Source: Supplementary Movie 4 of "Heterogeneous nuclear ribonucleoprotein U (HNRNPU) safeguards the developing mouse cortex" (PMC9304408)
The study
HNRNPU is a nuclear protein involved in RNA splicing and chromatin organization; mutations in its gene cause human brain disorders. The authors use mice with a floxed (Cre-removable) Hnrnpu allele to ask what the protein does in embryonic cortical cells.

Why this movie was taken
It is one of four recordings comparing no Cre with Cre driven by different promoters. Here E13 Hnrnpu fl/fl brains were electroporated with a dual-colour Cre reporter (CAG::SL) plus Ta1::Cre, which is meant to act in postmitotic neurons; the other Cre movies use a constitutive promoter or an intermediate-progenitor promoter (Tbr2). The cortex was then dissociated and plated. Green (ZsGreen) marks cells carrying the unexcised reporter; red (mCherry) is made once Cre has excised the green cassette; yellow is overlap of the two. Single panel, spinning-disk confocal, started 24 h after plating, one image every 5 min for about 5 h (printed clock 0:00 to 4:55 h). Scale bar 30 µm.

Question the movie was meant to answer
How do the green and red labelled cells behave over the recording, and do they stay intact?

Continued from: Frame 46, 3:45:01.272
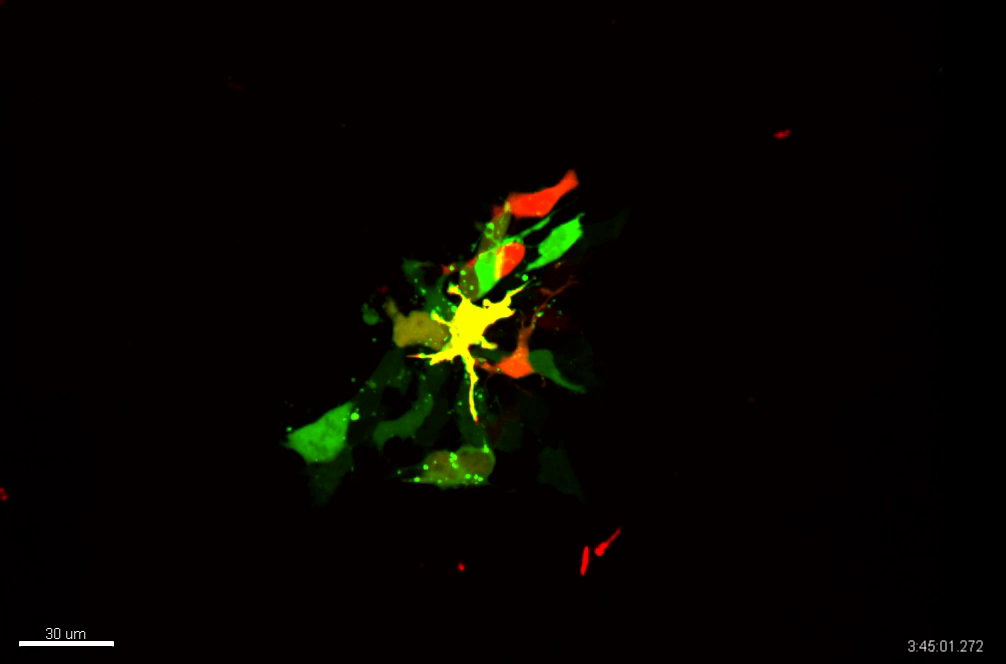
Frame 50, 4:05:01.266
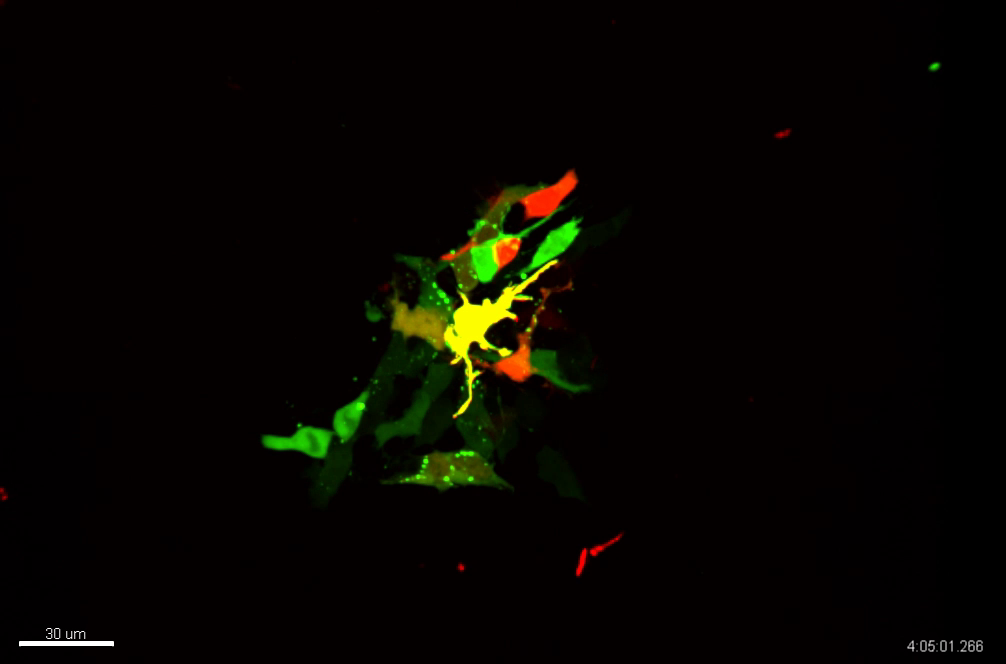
Another ZsGreen progenitor divides, which settles the lower-left cell's compaction as preparation for mitosis rather than rear retraction. By 4:00 a dark band crosses its body, probably condensed chromosomes excluding ZsGreen. By 4:05 it has become two lobes with a narrow waist, each holding a darker patch, as expected for newly separated chromosomes. It never became a full sphere, and the left lobe extends a thick process even as they separate. No mCherry is evident in it, again fitting inactive Ta1::Cre.

The bright double-positive cell withdraws its left branch and extends its upper-right process by roughly 13 µm, mostly between 3:50 and 4:00. Its downward process shortens until 3:55, then regrows, so neurite competition continues.

The lower mCherry cell stays filled, and a process now emerges clearly beyond the ZsGreen daughter, supporting its survival. The lower punctate pair flattens and regains pointed edges, so its compaction was reversible. No labelled cell is clearly lost.

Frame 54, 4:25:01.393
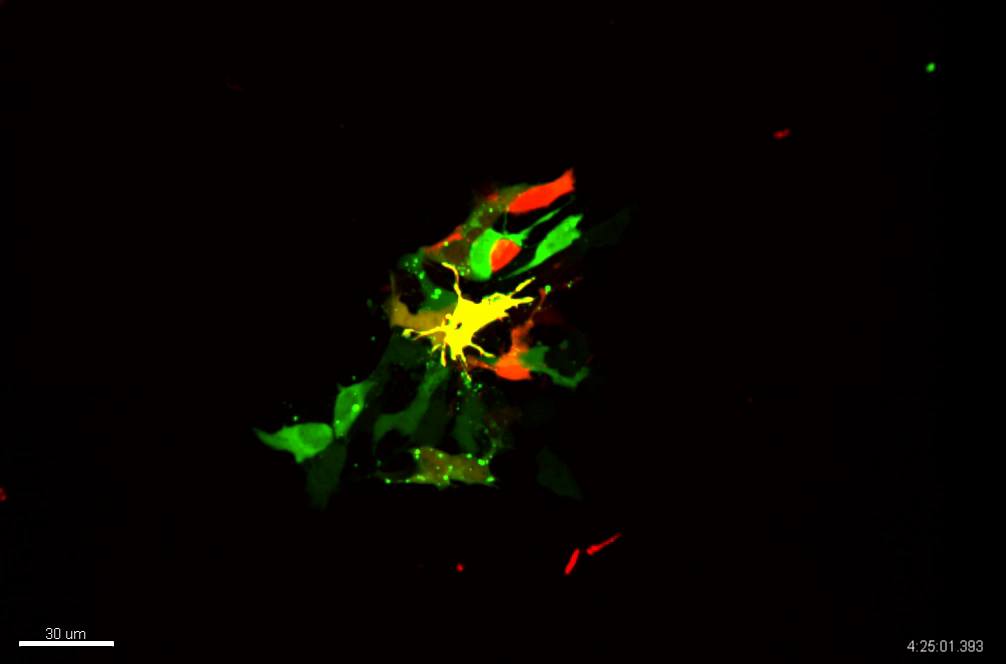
The lower-left dividing ZsGreen progenitor completes division, as both daughters re-attach. The left one first rounds by 4:10, resorbing the thick process it carried through separation, and both are angular by 4:15. The dark patch I read as chromosomes is replaced in the left daughter by a paler oval, probably its reformed nucleus readmitting ZsGreen.

The bright double-positive cell withdraws its downward process almost entirely between 4:05 and 4:25, leaving small puncta along its path, perhaps membrane fragments shed as it pulls back. Over the same period its upper-right process splits and shortens, while a leftward branch and a new upper-left one of about 13 µm grow, so it remains active but unpolarized.

The dimmer right double-positive cell keeps a filled soma. Its distal process looks like isolated beads in ZsGreen, but its mCherry still follows a continuous shaft through a triangular swelling, so the beads are probably puncta or varicosities rather than breakage. Both upper mCherry sisters stay filled. A faint round ZsGreen body at the cluster's left edge is lost between 4:15 and 4:20, leaving smaller pieces nearby, perhaps a fragment that lysed, detached or was engulfed.

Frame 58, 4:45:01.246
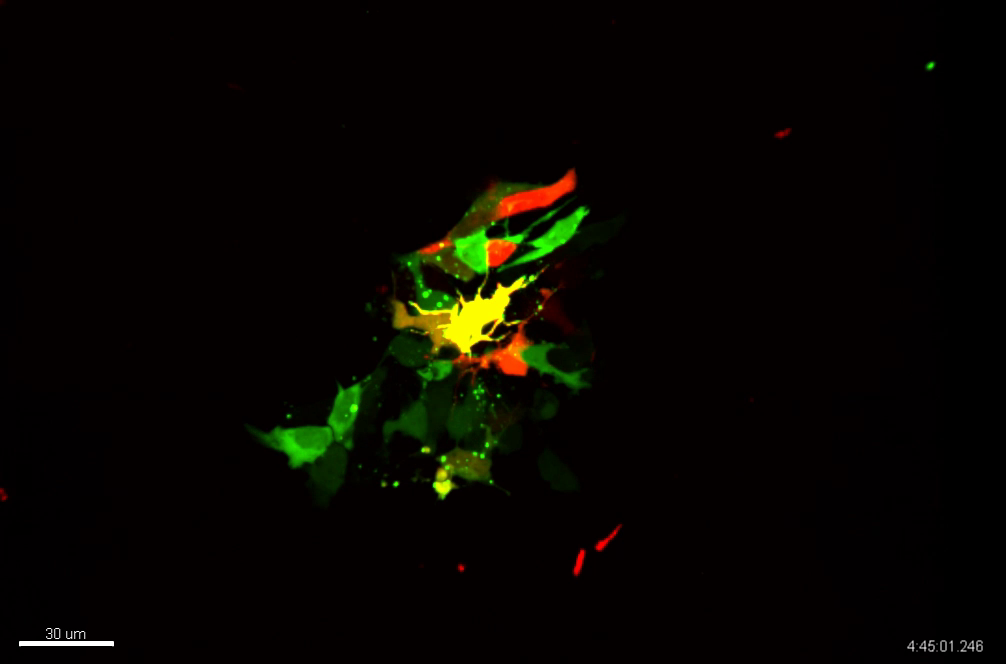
One cell of the lower punctate pair probably dies. By 4:30 its left side thins into a process studded with ZsGreen puncta. By 4:35 that process is breaking up and a bright mass holding both proteins gathers at the pair's edge. By 4:45 this is a knot of rounded lobes about 10 µm long, with beads stranded where the process lay. One of the two paler nuclear areas has gone, while the other soma stays filled. Apoptotic contraction and blebbing would do this, although strong retraction could too. Both cells had carried dim mCherry throughout, so Cre had probably acted there. In the companion no-Cre recording a ZsGreen cell collapses into similar lobes, so Cre is not required for such a death.

A faint ZsGreen cell near the 2:40 daughters becomes abruptly sharper and twice as bright at 4:35, with a bright pocket beside a paler region; it may be entering mitosis, failing or settling into focus.

The bright double-positive cell withdraws its upper-left branch by 4:30, then thickens toward the upper right. The dimmer right one shows a finely branched leftward process and keeps its long process. The upper mCherry sister elongates and stays filled, while the newest ZsGreen daughters remain spread.

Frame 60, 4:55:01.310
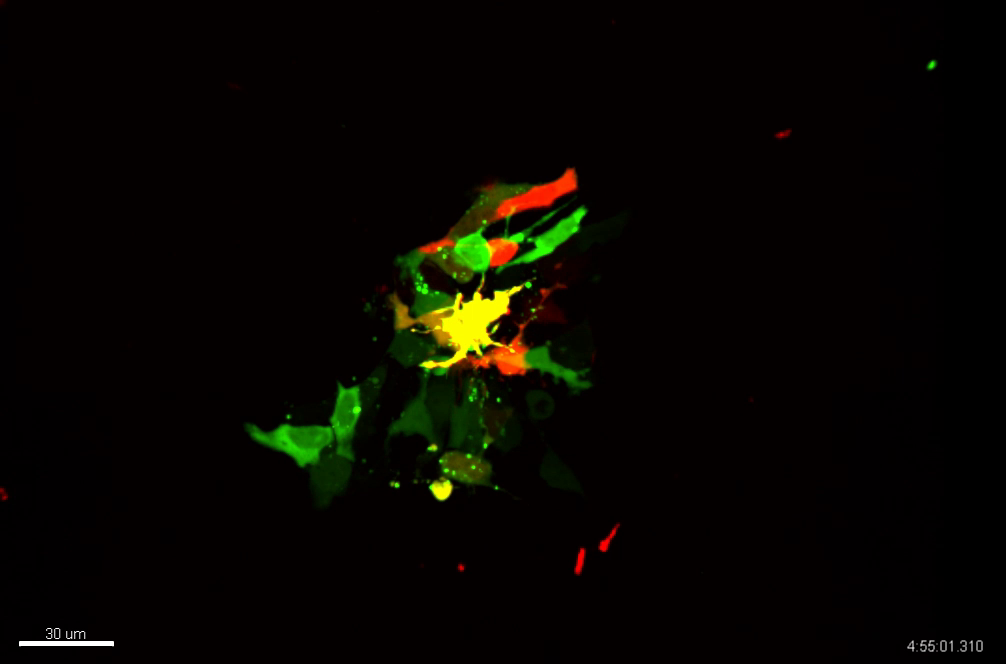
The collapsed cell of the lower pair condenses rather than recovers: its lobes merge by 4:50 into one dense body holding both proteins, about 7 µm across and smooth by 4:55, with stranded beads nearby. It is probably a shrunken apoptotic cell. Its partner rounds into a filled oval, now clearly separate, which confirms two cells. The faint ZsGreen cell that brightened at 4:35 is now a ring with a dark centre, perhaps chromosomes excluding ZsGreen or a vacuole.

The ZsGreen daughter beside the lower mCherry cell loses its angular shape between 4:50 and 4:55, either pulling in or rounding for mitosis; the recording ends too early to tell. The bright double-positive cell shortens its upper-right process and extends a lower-left one of about 15 µm, still unpolarized.

Overall, ZsGreen cells divided three times, probably four, without clear loss of an intact cell, while all five probable deaths involved mCherry. Both upper mCherry cells remain filled, so loss is selective. In the companion no-Cre recording, however, several ZsGreen cells round, vanish or collapse in the same ways, so these losses alone cannot be assigned to HNRNPU.

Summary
Embryonic cortical progenitors and young neurons shared this cluster. Ta1::Cre had switched some from ZsGreen to mCherry, while HNRNPU itself was not measured. ZsGreen cells kept cycling: one rounded by 0:15 and divided by 0:20, a dim one probably divided at 0:45, another divided at 2:40, and the lower-left one at 4:00–4:05. mCherry-expressing cells had mixed fates. Four disappeared abruptly: an isolated, dim double-positive cell (0:25–0:30), a faint mCherry-only disc (0:40–0:45), the left mCherry cell (0:50–0:55) and a faint mCherry-only spindle (1:20–1:25). All but the disc visibly rounded first. From 4:30, one of two apposed punctate cells below the cluster collapsed into a dense body that remained at 4:55. The upper mCherry cell withdrew both processes, compacted and resolved into two filled cells from 3:05 to 3:45, probably by division. The bright double-positive cell repeatedly extended and withdrew processes, as cytoskeletal turnover would produce, without keeping one dominant. Its dimmer right neighbour kept a filled soma and a long process that stayed continuous in mCherry.

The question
The movie answers partly. ZsGreen-dominant cells remodelled, divided and showed no clear loss of an intact cell, although some small round bodies disappeared (0:15, 2:40, 4:05 and 4:25 frames). mCherry-expressing cells did not all stay intact: four probably died early (0:30, 0:55 and 1:45 frames) and a fifth collapsed late (4:45 and 4:55). Others, including both upper mCherry cells and the bright double-positive cell, remained filled at 4:55. Within this field, loss falls on cells with Cre activity. The companion no-Cre recording limits that reading, because several ZsGreen cells there also round, vanish leaving puncta, or collapse into lobes. Death therefore occurs in these cultures without Cre, and this one field cannot show an excess. Detachment is not excluded for every loss, and reporter excision does not prove HNRNPU loss. In other work, Emx1-Cre deletion of Hnrnpu is reported to cause instability and death in cortical progenitor populations (PMC9804147). Death rates over many cells of each genotype are needed.

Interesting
Several cells shift toward mCherry. In the dimmer right double-positive cell mCherry rises about threefold while ZsGreen changes little, mostly from 2:20 to 3:00. The left neighbour of the bright cell and the lower punctate pair also shift, partly by losing ZsGreen, whereas the ZsGreen-only lower-left cell stays constant. Cells may therefore be at different times after excision and different stages of HNRNPU depletion. I am fairly confident of the shift, less so of its timing, since overlap confuses the left cell. Ratio tracking with HNRNPU immunostaining afterward would test this.

An mCherry cell probably divided (3:05–3:45), so Ta1::Cre may act in some progenitors, or excised cells may finish a last division. My confidence is fairly high, because it withdrew its processes, compacted and furrowed, although stacked cells could separate similarly. A nuclear label, EdU and PAX6, TBR2 and TUBB3 staining would decide.

Process loss and rounding preceded disappearance in the isolated double-positive cell and the left mCherry cell, and a no-Cre ZsGreen cell followed the same order. This looks like a common route to death in these cultures rather than one specific to HNRNPU loss. Faster imaging with caspase-3 and membrane-permeability reporters, compared with no-Cre and wild-type cells given Cre, would test whether deletion makes it more frequent.

